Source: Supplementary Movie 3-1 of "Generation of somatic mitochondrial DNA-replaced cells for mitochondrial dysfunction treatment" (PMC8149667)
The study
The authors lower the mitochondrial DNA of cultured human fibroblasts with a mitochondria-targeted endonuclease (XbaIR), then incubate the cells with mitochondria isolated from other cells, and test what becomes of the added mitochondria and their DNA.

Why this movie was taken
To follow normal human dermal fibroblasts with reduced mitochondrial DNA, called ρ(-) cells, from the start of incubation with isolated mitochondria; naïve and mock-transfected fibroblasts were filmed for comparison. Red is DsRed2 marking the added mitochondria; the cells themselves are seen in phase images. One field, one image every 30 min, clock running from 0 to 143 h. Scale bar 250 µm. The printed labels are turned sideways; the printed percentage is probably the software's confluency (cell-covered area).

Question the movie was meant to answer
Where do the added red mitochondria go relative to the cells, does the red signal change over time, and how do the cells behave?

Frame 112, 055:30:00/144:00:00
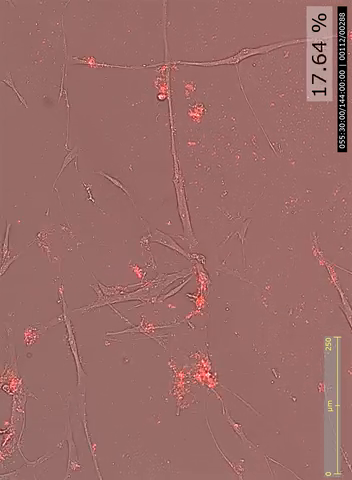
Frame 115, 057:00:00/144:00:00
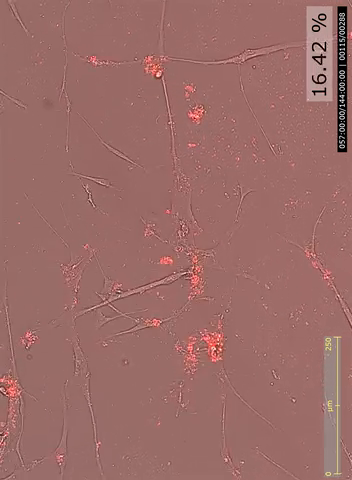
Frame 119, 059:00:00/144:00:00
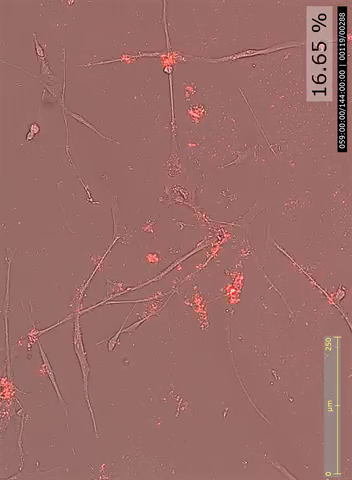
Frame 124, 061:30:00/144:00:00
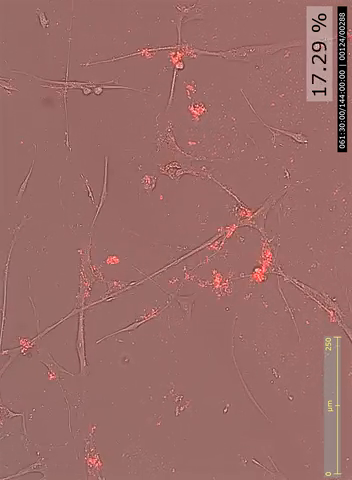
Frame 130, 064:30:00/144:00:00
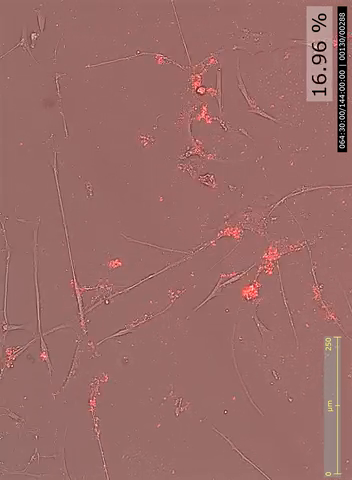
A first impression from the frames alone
A small-cell, apparently dividing phase starts before the probable medium change, after about 58 h with no clear division. Seen: no clear division was noted for about 58 h, and printed cover stays near 16-19% from about 38 h. Short, nearly DsRed2-free spindles then gather at upper left by about 55-59 h. Rounded pairs follow at 59 and 61:30, and rounding then pairing at 63-64:30. All this precedes the handling step at 65 h, so fresh medium alone cannot explain the onset, although it may explain the later acceleration. Inference: depleted cells may leave a lag together, a less-depleted or untransfected minority may be taking over, or some mtDNA may have recovered. The concentration at upper left makes a local or clonal source plausible.

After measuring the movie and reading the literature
Depleted skin cells divide before probable medium change
In one field of skin cells with reduced mitochondrial DNA given foreign mitochondria, six of seven rounding events before a probable medium change at 65 hours gave two cells, two of them already at 34 and 47 hours, so the claimed 58-hour silence is wrong.

What could not be tested comes first. No movie of depleted cells without added mitochondria is available, ancestry was not traced, and no image gives a cell's mtDNA level. The cause of any change in division is therefore untested.

The first reader said that depleted fibroblasts fed foreign mitochondria show no clear division for about 58 h and then start dividing before a probable medium change at 65 h. The silent phase is wrong. At 33.5 h a cell on the central process rounds up, is a bright pair at 34 h, and is followed by new spread cells. At 47 h a second pair lies below the hub. Small spindles are present by 24 h and several by 38-45 h.

Division before the handling step is right. I found seven events before 65 h: four seen as pairs, two as a round cell followed by two cells, one unresolved. The step itself is a field jump between frames 130 and 131 with new floating shadows. Fresh medium did not start division in this field.

A local clone is weakly supported: three of seven events lie at upper left, and the spindles there first appear at or near the left edge, so immigration contributes.

Division may become more frequent: two events in 55 h, then five in 9.5 h, about 0.003 and 0.024 per cell-hour with rough cell counts. P runs from 0.006 to 0.10 by exposure and missed events, and the windows were picked afterwards. After the step the rate is about 0.014, then about 0.028. There is no immediate jump, but a later effect of medium is not excluded.

The timing may not be special to depleted cells. MOESM10, by file order the naive cells, has two pairs at about 49-50 h, before its own step at 69 h. MOESM11 and MOESM12 were not counted.

The paper plots the population version. In Fig 1e, treated cells grow slowly until the marked medium change near day 9.9 and faster after; depleted cells alone stay nearly flat. The text uses the movie for uptake and loss of red signal. What is left as new is small: single divisions precede the step in one field.

I conclude that unsynchronised division, possibly rising with recovery, explains the movie (0.6). Outgrowth of poorly depleted cells stays open, as puromycin enriched transfected cells only two-fold. Another group saw no stable clones after coincubation of fully depleted cells. A sharp common exit from a lag is not supported.

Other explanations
1. Medium change starts division: excluded as trigger of onset in this field (6 resolved events before or spanning the step, 5 fully before). Not excluded as a help later: rate about 0.014 then 0.028 per cell-hour after it, and Fig 1e rises after MC, slightly even in rho(-). As sole cause of onset 0.03.
2. Outgrowth of a less-depleted or untransfected minority: not excluded, about 0.35 as a contributor. For: puromycin enriched transfected cells only 2-fold. Against, weakly: rho(-) cells without mitochondria stay near 15-25% in Fig 1e, but they rise slightly after MC.
3. Migration into the field: contributes; spindles appear at the left edge. Does not make the pairs.
4. Local clone at upper left: only 3 of 7 events are there; ancestry not traced. About 0.1 as the main source.
5. mtDNA regained from the added mitochondria: possible (Fig 1c, day 12), untested in time or per cell.
6. Retraction or death: unlikely for the 4 seen pairs; possible for g.
7. Surviving donor cells in the mitochondrial preparation: untested here. Their STR check (Fig 2i) is on patient cells. Donor cells should be brightly red, and the dividing cells do not look so (by eye). About 0.03.

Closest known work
Nearest: PMC8149667 (opened, source): same experiment and its growth curve with MC marked. Left as new: only that single divisions (6 of 7 events) precede the step in one field.
PMC4190914 (opened, passages): same group, coincubation with isolated mitochondria; uptake in 1-2 h, improved viability of depleted cells for several days; 6 h time-lapse, no division onset in the passages read.
PMC3760891 (opened, passages): endonuclease-made rho0 cells repopulated by cytoplast fusion, doubling time measured weeks later.
PMC7864630 (opened, passages): coincubation gave no stable clones from fully depleted cells, a caution against crediting transferred mtDNA; cells here are only partly depleted.
PMC8511013 (opened): correction. PMC4463621: seen in search only.

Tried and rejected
First template matcher: 3 hits, too strict, gallery crashed. Ring matcher: 5 of 6 known events, missed b; many debris hits. Same matcher in MOESM10 missed the pairs later seen by eye, so its low count is no evidence of absence. Texture cover proxy: dominated by particles, fell from about 0.7 to 0.4 over frames 20-135, not used. Two close-ups in a check (first panel) were at the wrong place; a check replaced them. Full lineage tracking, red content per cell and blind recounting were not done. Main movie taken as MOESM9 / 3-1 because that number is missing from the list.

